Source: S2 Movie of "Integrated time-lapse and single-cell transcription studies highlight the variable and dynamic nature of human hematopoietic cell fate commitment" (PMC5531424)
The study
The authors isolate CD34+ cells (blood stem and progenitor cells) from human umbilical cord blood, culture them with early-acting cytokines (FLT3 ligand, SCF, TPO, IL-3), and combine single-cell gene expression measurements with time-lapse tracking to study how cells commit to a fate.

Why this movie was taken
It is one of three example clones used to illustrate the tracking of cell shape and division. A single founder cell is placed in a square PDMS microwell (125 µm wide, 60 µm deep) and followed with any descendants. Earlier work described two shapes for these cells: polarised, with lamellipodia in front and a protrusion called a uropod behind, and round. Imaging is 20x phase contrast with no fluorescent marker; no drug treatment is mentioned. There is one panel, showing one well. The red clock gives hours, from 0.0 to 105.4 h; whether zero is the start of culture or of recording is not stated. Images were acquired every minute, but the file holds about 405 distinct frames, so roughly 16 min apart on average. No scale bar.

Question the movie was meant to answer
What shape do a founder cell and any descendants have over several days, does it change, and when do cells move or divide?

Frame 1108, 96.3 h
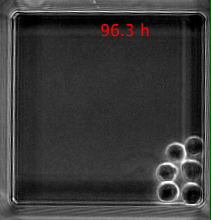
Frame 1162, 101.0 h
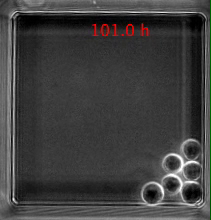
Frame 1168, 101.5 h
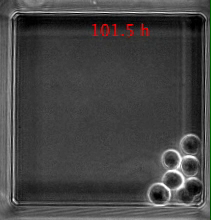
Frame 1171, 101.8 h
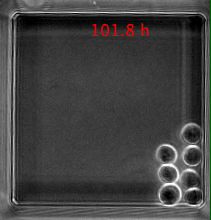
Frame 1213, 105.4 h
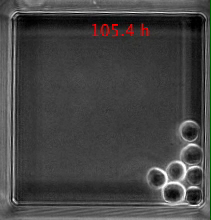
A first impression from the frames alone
A progenitor cleaves into two lobes and is then one cell again: probable cytokinesis failure. Seen: a broad round cell at 102.3 h becomes two similar lobes by 102.5 h, joined by a thin neck at 102.8 h. By 103.1 h one round body of the mother's width stands there. The count goes seven, eight, seven, and seven bodies remain at 105.4 h. Inference: the furrow or late bridge regressed and left a binucleate, tetraploid cell. Established: early megakaryocytes can regress a furrow to become polyploid, and TPO is in the medium, so the start of a megakaryocyte programme is a tempting guess. An accidental failure fits too. The two inner sisters rearrange against this cell by 103.1 h, so pushing by neighbours could have forced the halves together. A hidden daughter is the main rival, because corner daughters do overlap at 101.5 h, but the mother-sized outline is against it.

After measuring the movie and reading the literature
A blood progenitor splits, then becomes one again
Late in this recording, one human blood progenitor rounds up, pinches into two near-equal halves, and within about 50 minutes is a single body of its original size again, which looks more like a failed division than a passing change of shape, although the shape change is not excluded.

Cells that become polyploid often start to divide and then undo the split. One cell in this round human cord-blood clone appears to do so, 1 of 7 divisions or attempts in the well.

What could not be tested comes first. No nucleus, DNA content or lineage marker is visible, frames are about 16 min apart, and there is no z-stack. The moment of rejoining is not seen.

What is seen. At 102.3 h the last undivided cell of its generation is round and bright. At 102.6 h it is two lobes, at 102.8 h two round lobes with a narrow dark bridge, and at 103.1 h one round body. The mother is 22.1 px across and the lobes 16.9 and 17.9 px, together about 98% of her volume as spheres. The single body is 21.2-24.7 px in 10 of 10 later frames. The other 6 divisions in the well keep their added cell, as do 2 of 2 in S3 over about 11 h and, over shorter follow-up, 3 of 3 inspected in S1.

Polarised cells in these movies also look like dumbbells, so I compared lobes directly. At 102.6 h the candidate's lobes are matched (0.98) and divided by a bright ridge (225). None of 12 S1 dumbbells reaches both values, though one comes close (0.96, 196). Two results go against me. At 102.8 h the candidate falls in the dumbbell range (0.88, 84), and at 105.2 h the same body is two-lobed again with unequal lobes (0.62, 28), which is not a division figure.

Judgement. A nearly complete cleavage that reopened is the best reading, about 55%, and a binucleate cell is inferred from it. A change of shape without mitosis has about 25%. A daughter hidden over her sister has about 14%: the near-circular, mother-sized outline speaks against it.

The cause is untested. TPO was in the medium, but nothing seen favours a megakaryocyte programme over accident. Pushing by neighbours is possible and unproven.

Novelty. The paper's text and Figs 2, 3, 4, S4 and S5 do not mention or plot such an event. Its time-lapse spreadsheet was unavailable. The nearest result I opened is human hepatocytes whose completed furrows regress 0.5-2.5 h after furrowing, a paper that also cites furrow regression in megakaryocytes. Endomitosis has been recorded in tracked human progenitors. What remains is one unmarked candidate of a known kind. The authors' one-minute frames from 102.3 to 103.1 h and 104.9 to 105.4 h would show whether the bridge widened.

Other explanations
1. Change of shape without mitosis (body plus uropod, then rounding), about 25%.
- For: polarised cells in S1 and S3 make dumbbells; this clone's first daughters did so at 43-45 h; the paper says most cells switch shape and that low-CD133 sorted cells gave round or fluctuating progeny; 1183 and 1210 fall in or below the uropod range.
- Against: at 1180 none of 12 S1 uropod cases matches both lobe equality and ridge; perfect rounding just before; no lamellipodium; the paper labels the clone round.

2. Two complete daughters, one hidden over the other, about 14%.
- For: a 60 um deep well, seen in projection.
- Against: stacked 17-18 px daughters would look daughter-sized or oblong, but the body is 21-23 px with aspect ratio 1.04-1.11 in 8 of 10 frames; no overlap border at 1210, unlike the overlapping daughters at 763 and 1168.

3. Daughters fully separated, then fused, or one engulfed the other, about 5%. No rim or vacuole seen. Cannot be told from bridge reopening at 16-min intervals.

4. Artefact of splicing or repetition, below 1%. Clock even, neighbours move continuously.

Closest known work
Nearest opened: PMC11090133, human hepatocyte organoids.
- Same: the furrow ingresses fully and later regresses, leaving one binucleate cell; regression 0.5-2.5 h after furrowing, compatible with up to about 0.8 h here; 5-8% of M phases.
- Differs: liver, with membrane and nuclear markers and many events.
- It also states that the first endomitosis of megakaryocytes shows furrowing then regression (citing Geddis 2007 and Gao 2012).

PMC9519589 (opened, keyword passages): human megakaryocytic-erythroid progenitors tracked until they divided, died or "visibly began endomitosing". Same: endomitosis in tracked human progenitor clones. Differs: lineage stained.

PMC4751386 (opened, keyword passages): incomplete cytokinesis in mouse osteoclast precursors under RANKL. Different cell and signal.

PMC3306542 (Gao 2012): not in the open collection, known only through the citation above.
PMC3021501, PMC5466120: abstract openings only.

What is left as new: one unmarked candidate in a round cord-blood progenitor under early-acting cytokines. No new mechanism.

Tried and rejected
Ray-cast contours saturated and were discarded for watershed and inscribed circles. Ridge brightness alone does not separate division from uropod, so lobe equality was added and 12 uropod cases and 8 division measurements compared. That test supports division at 1180 but not at 1183 or 1210, and the probability was lowered. My earlier description of 1210 as a repeat of the same near-equal split is withdrawn: its lobes are unequal. Repeats in S1 and S3 were sought and not found. Megakaryocyte growth was rejected: the later body is about mother-sized.

